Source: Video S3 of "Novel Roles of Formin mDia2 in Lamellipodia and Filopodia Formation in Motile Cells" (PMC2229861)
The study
The authors ask what mDia2, a protein that nucleates actin filaments and binds their growing ends, does at the edge of cultured motile cells. They reduce its level with siRNA, or express altered forms of it, and examine the cells by light and electron microscopy.

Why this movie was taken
It belongs to the gain-of-function part. A living B16F1 mouse melanoma cell expresses GFP-ΔGBD-mDia2, a constitutively active mutant lacking the GTPase-binding domain and part of an inhibitory domain. It is a single panel: a phase contrast image of the cell (displayed here in green and dark tones) overlaid with the GFP fluorescence, which is shown in red. Red therefore reports where the mutant protein is; actin is not labelled. Cells were kept at 35 °C. There are 35 frames; the printed clock, read as minutes:seconds, runs from 00:00 to 04:49, about 8.5 s per frame if evenly spaced. No scale bar is visible in the frames supplied.

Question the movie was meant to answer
How do the cell edge and any protrusions behave over time in a cell expressing this mutant, and where is the mutant protein as they change?

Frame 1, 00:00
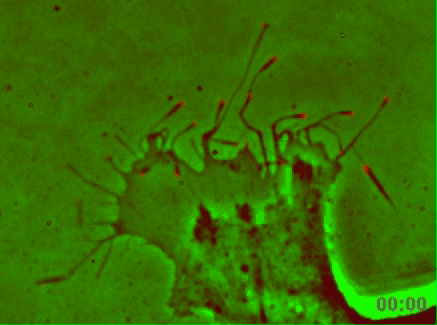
This is the front of a B16F1 melanoma cell, where actin polymerization pushes the plasma membrane outward. In these cells, Arp2/3-branched networks normally drive a broad, flat lamellipodium, while filopodia contain parallel bundles whose barbed ends face the tip. mDia2 nucleates filaments and stays on their growing barbed ends, shielding them from capping; autoinhibition keeps it quiet until Rho-family GTPases bind. GFP-ΔGBD-mDia2 escapes that control, so the movie asks what unrestrained formin activity does to the edge, and whether the formin travels with the growing ends.

The cell already bears many long filopodia around a thin, ragged lamella, with the thicker, granular cell body behind. Several filopodia widen toward their ends into clubs, and some bend sharply, so their bundles may be kinked or weakly anchored. The mutant is concentrated at most tips along the front, where barbed ends would be expected, although actin itself is unlabelled. There are exceptions: one spot sits partway along a shaft, another marks the cell-facing end of a thick rod on the flank, and a few lie within the lamella. Filopodia on the opposite flank show little or no signal, perhaps because they hold less mutant or do not depend on it. A single frame cannot tell which are growing.

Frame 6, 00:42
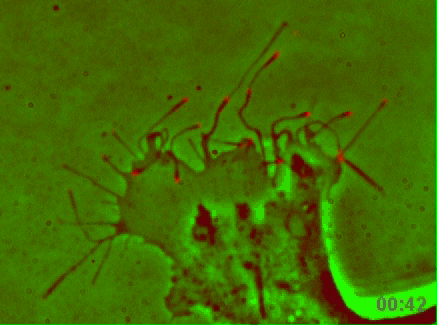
The mutant stays with protrusion ends as they move, which supports formin riding on growing barbed ends. Several front filopodia lengthen slowly, each with its mutant spot still at the tip. The spot partway along one shaft moves outward nearly in step with the tip beyond it, so it probably marks the end of a second, shorter bundle. Growth need not be directed outward: one mutant-tipped rod points into the lamella and creeps farther from the edge, and another creeps along the margin beside it, its dense shaft lengthening behind.

The flank rod behaves differently. It reaches the cell margin mutant end first, covering about five times the distance of any nearby front tip, while its far end follows and its length stays similar. That speed favours pulling by its thin tether, or sliding, over growth at the mutant end matched by loss at the other.

Several opposite-flank tips carry weak mutant signal, yet an elbowed filopodium there lengthens at least as much as the brightly marked ones. The longest front filopodium mainly swings sideways; its displaced spot probably reflects movement between exposures. The lamella barely advances.

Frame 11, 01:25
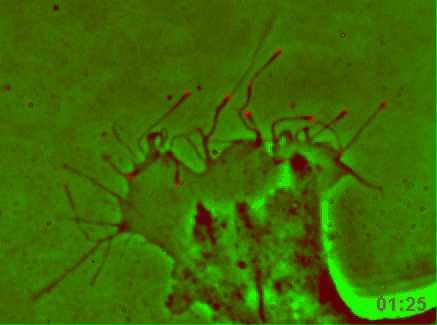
A third mutant-tipped bundle appears beside the base of the two-spotted filopodium, as a second shaft running alongside the kinked one, while the spot at the adjacent lamella edge disappears. Its tip arrives there in a single step between 01:16 and 01:25, more than ten times farther than any creeping tip moves in that time. An existing bundle therefore probably swung or tilted into focus instead of growing there. Farther out, the middle spot again moves outward and gains slightly on the tip, as expected of separate bundles sharing one tube.

The flank rod's dense part shifts into the cell margin, leaving a thin process whose far end stays nearly in place. Tether retraction alone would draw in both ends, so this phase favours filament loss at the trailing end or sliding inside the membrane. Its mutant signal dims, as do several other spots, so bleaching or focus cannot be separated from dissociation.

The inward-pointing rod and the mutant-led bundle along the margin both still creep. On the opposite flank, the longest filopodium and the elbowed one lengthen more than the brightly marked front tips despite little mutant signal, so the amount of mutant at a tip does not set its speed. The lamella still barely advances.

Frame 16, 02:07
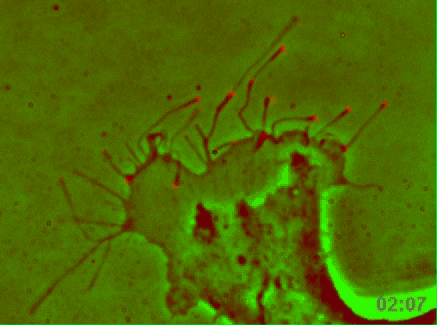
The bundle lying beside the two-spotted filopodium becomes a separate upright protrusion, mutant at its tip. Its end creeps outward, then swings away abruptly between 01:50 and 01:59, as though stored bending were released. The older kinked shaft remains behind, thin and intact, so the two were probably overlapping filopodia, although a bundle that pushed out through a shared tube would look similar.

The flank rod finishes entering the cell. Its dense part disappears into the corner as lamella fills in beside it, leaving only the thin tail outside with a nearly fixed far end. Disassembly from behind or sliding inward would both leave such an emptied process.

The longest front filopodium's outer segment returns to focus by 02:07, with weak mutant signal at its tip beyond the brighter inner spot. Front tips and the mutant-led bundle at the lamella margin move little, consistent with slow elongation of persistent bundles. The weakly marked opposite-flank filopodia keep lengthening faster.

The front margin also fills gaps between filopodial bases, so local spreading continues without broad advance. Spots look brighter at 02:07, but background rises too, so this is not evidence of recruitment.

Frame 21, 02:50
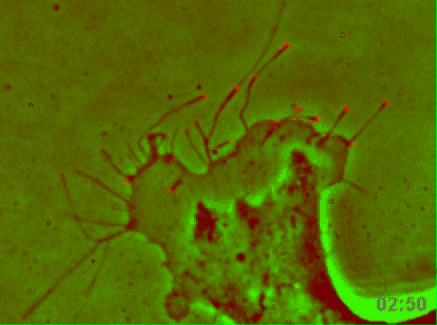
The lamella now advances locally, bulging forward between filopodial bases at the front corner nearest the earlier gap-filling. The margin passes the mutant-capped wedge, leaving it largely embedded, and approaches the end of the bent filopodium, whose tip barely moves. Filopodia here can therefore lose exposed length without tip retraction. Branched assembly probably fills these gaps, but actin is unlabelled. The upright filopodium disappears between 02:07 and 02:16, too fast to attribute confidently to disassembly; a mutant spot near the new margin at 02:41 could be the same tip back in focus.

The inward-pointing rod separates from the edge. Its mutant end creeps farther inward while the outer end follows faster, leaving a shorter free rod. Like the flank rod, it fits growth at the mutant end with greater loss behind, though tilt or transport could contribute.

Mutant spots in the two longest front filopodia still move outward slowly. The longest filopodium's outer segment swings and bends, while the thin unmarked corner process shortens late.

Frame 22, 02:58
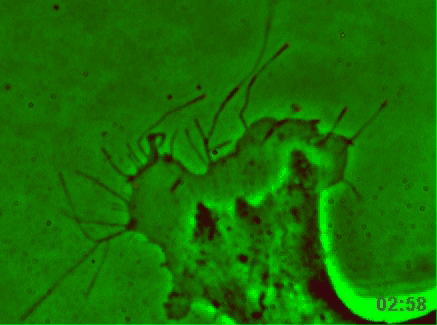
The filopodial bundles persist although the mutant signal at almost every tip drops sharply in this single step. The diffuse background falls with it and the shafts keep their shape and length, so a change in fluorescence exposure or focus explains this better than formin leaving all the ends at once. Mutant loss or recruitment cannot be judged here.

The lamella continues its local advance at the front corner: its margin now reaches the end of the bent filopodium, whose shaft lies along the new edge. The tip itself hardly moves, so this filopodium again loses exposed length through spreading, probably by branched assembly, rather than by retraction.

The longest filopodium's outer segment swings sideways again, and the thin corner process bends, showing how flexible or weakly anchored these ends are. The free rod in the lamella shows no clear net movement over this interval.

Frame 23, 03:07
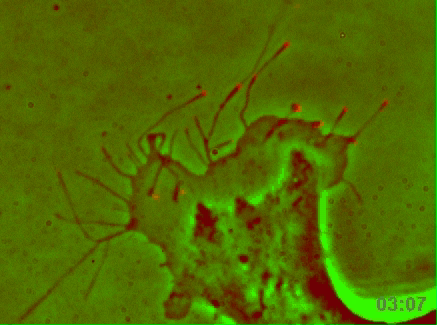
A mutant-tipped bundle at the edge is released from its position and swings into the lamella within a single step. At 02:58 a dense rod ran along the margin below the bent, hooked filopodium, with a faint mutant spot at its lower end. By 03:07 that stretch of edge has thinned and a rod of similar length slants inward from the filopodium's base, its mutant end now inside the cell. Conserved length and a nearly fixed outer end suggest pivoting of a stiff bundle, probably from loss of membrane attachment or release of bending, rather than new polymerization, which would have to be unusually fast here.

The neighbouring free rod also turns and shifts inward, so flow or force within the lamella may act on both. Their mutant spots lie beside the rod ends, consistent with movement between exposures.

Mutant signal returns at the established tips, which barely moved, supporting the view that the previous drop was an imaging effect.

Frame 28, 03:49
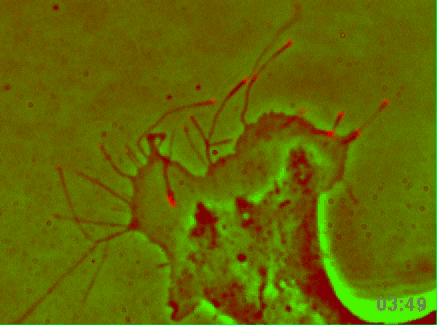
Two mutant-tipped bundles inside the lamella join into one. At 03:15 the free rod's unmarked end touches the pivoted bundle's mutant end, with two mutant spots still apart. By 03:24 the rods lie in line with both mutant ends facing inward, and by 03:32 the two spots form one elongated patch. The joined rod is about a third longer than the pivoted bundle, less than the free rod would add end to end, so the two probably overlap partly, perhaps held by crosslinkers such as fascin. In other cells, filopodial bundles that touch at their tips merge lengthwise like a zipper (PMC7296148). This alignment is far faster than the creeping elongation seen elsewhere.

The bent filopodium now buried in the front margin keeps gliding, mutant end first, to the base of the next filopodium, which fits growth at the formin-bearing end or sliding. At the corner beyond, another mutant-capped bundle pushes outward along the base of the outermost filopodium. The inner bundle of the longest filopodium extends until its tip nearly meets the kinked shaft, whose middle spot hardly moves. The curved filopodium on the other side also lengthens as its shaft bows. The isolated spot ahead of the lamella fades as the margin approaches, so engulfment, focus change or loss of mutant remain possible.

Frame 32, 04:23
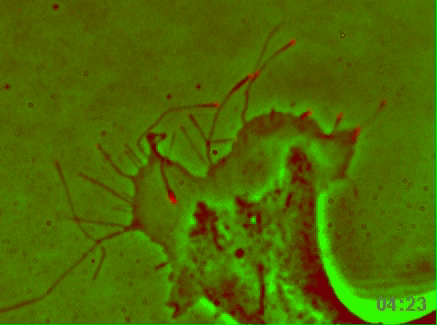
The isolated mutant spot ahead of the lamella is the tip of a bundle that survives the advancing margin. At 03:58 it caps a dense rod running back into the lamella, and it stays at the tip as a short spike just beyond the edge, so its fading was probably a focus effect. The bent filopodium's buried bundle behaves differently: on reaching the next filopodium's base it stops, and its mutant signal falls by about two-thirds while neighbouring tips keep most of theirs. Release of formin from a stalled end is possible, but its shaft loses contrast too, so burial out of focus is not excluded.

Spreading again buries filopodia from their bases: lamella fills the front corner around the mutant-capped bundle there, while the outermost tip hardly moves. Slow outward movement continues at the curved filopodium and at the longest filopodium's inner bundle, whose mutant tip now nearly meets the kinked filopodium's middle spot. The joined rod inside the lamella stays single and almost still.

Filopodia with little signal bend more. The longest front one's faint outer segment swings and blurs, and the longest opposite-flank filopodium kinks at 04:15. A neighbouring process, which had been lengthening, folds in the same step and then loses the part beyond its fold within one interval. Breakage or tilt explains that better than gradual disassembly.

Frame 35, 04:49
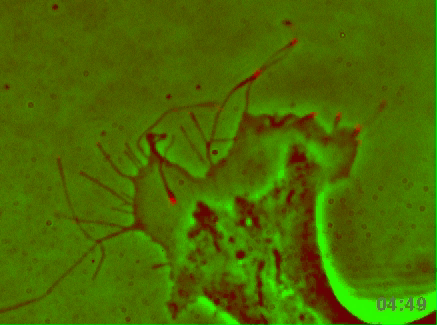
The mutant-tipped bundles mostly persist to the end while the lamella between them remodels. The longest filopodium's inner bundle brings its tip up to the kinked filopodium's middle spot, and two mutant spots become one elongated mark. The shafts now overlap there, but joining cannot be shown. Beyond it, the kinked filopodium's outer mutant tip barely moves. The bundle buried at the front margin has almost lost its mutant spot and its dense shaft is hard to follow, so its fate is unclear.

The front lamella squares off around the base of the kinked filopodium and develops dark, wavy folds, probably ruffling where the edge lifts instead of extending. The short mutant-capped spike leans along this margin, and the corner beside it fills in slightly.

The longest filopodium's outer segment blurs and changes position between frames, ending with a distinct far end, so it moved out of focus without retracting. The curved filopodium's tip also swings and returns as it blurs, so its fading mutant signal need not mean formin release. On the opposite flank, the folded process stays short while the elbowed filopodium is still lengthening. The joined rod inside the lamella stays intact and almost still, mutant at its inner end.

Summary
Filopodia grow when actin filaments lengthen at barbed ends facing the tip, and formins can stay on those ends. Here a formin freed from Rho control marks the ends of many bundles in a B16F1 cell. At 00:00 the edge already bears long filopodia, several thicker near the mutant-marked tip. Through 04:49 most persist. Some front tips move outward slowly with mutant still on them, while others stall, swing or bend. Weakly marked filopodia on the opposite flank lengthen faster.

A dense, mutant-led rod reaches the flank margin by 00:42 and sinks into it by 02:07, leaving a thin tail. Inside the lamella, an inward-pointing rod detaches around 02:50, a second bundle that had crept along the margin pivots in at 03:07, and the two join by 03:32. From about 02:50 the front lamella advances locally and buries filopodial bases, then develops folds that are probably ruffles by 04:49.

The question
The movie answers this partly. It clearly shows mutant protein at the ends of long-lived protrusions (00:00, 01:25, 03:49) and staying there as some extend: the kinked filopodium's tip and middle spot, the longest filopodium's inner bundle and the curved filopodium all end farther out. The lamella changes separately, spreading between filopodia (02:58 to 04:49). Mutant also marks ends within shafts and inside the cell, so it follows bundle ends more than the cell edge. Its amount does not predict extension: an elbowed opposite-flank filopodium nearly doubles its length with only weak signal.

Filopodium initiation by the mutant is not shown, because most filopodia predate the movie and no control cell is present. Actin is unlabelled, and exposure or focus changes, as at 02:58, limit judgements of recruitment or release; one buried bundle loses its spot while its neighbours keep theirs (03:49 to 04:40), a possible release.

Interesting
1. Mutant-led rods move without clear anchorage at the edge. The inner rod (around 02:50) creeps and may treadmill, adding actin at the mutant end and losing it behind. The flank rod first moves about five times faster than nearby front tips at constant length (00:00 to 00:42), so pulling or sliding is likelier there. My confidence is moderate. In another cell expressing the mutant, GFP-actin fills filopodial thick ends and a rod inside the lamella (Video S4). Photobleached marks on labelled actin would stay put during treadmilling but travel with a sliding rod.

2. The longest front filopodium has a thick, mutant-tipped inner bundle advancing beside or within a thinner extension (00:00 to 04:49). Staggered bundles may share one membrane tube. I am fairly confident of the movement, less of the shared membrane. A membrane label with correlative electron microscopy would distinguish sharing from overlap.

3. Two rods inside the lamella align with their mutant ends facing the same way and join (03:15 to 03:32), then stay together. Crosslinking could let bundles thicken by merging, as filopodia that touch at their tips do in other cells (PMC7296148). The joining looks convincing; the mechanism is a guess. Imaging labelled fascin and depleting it would test whether it holds them together.

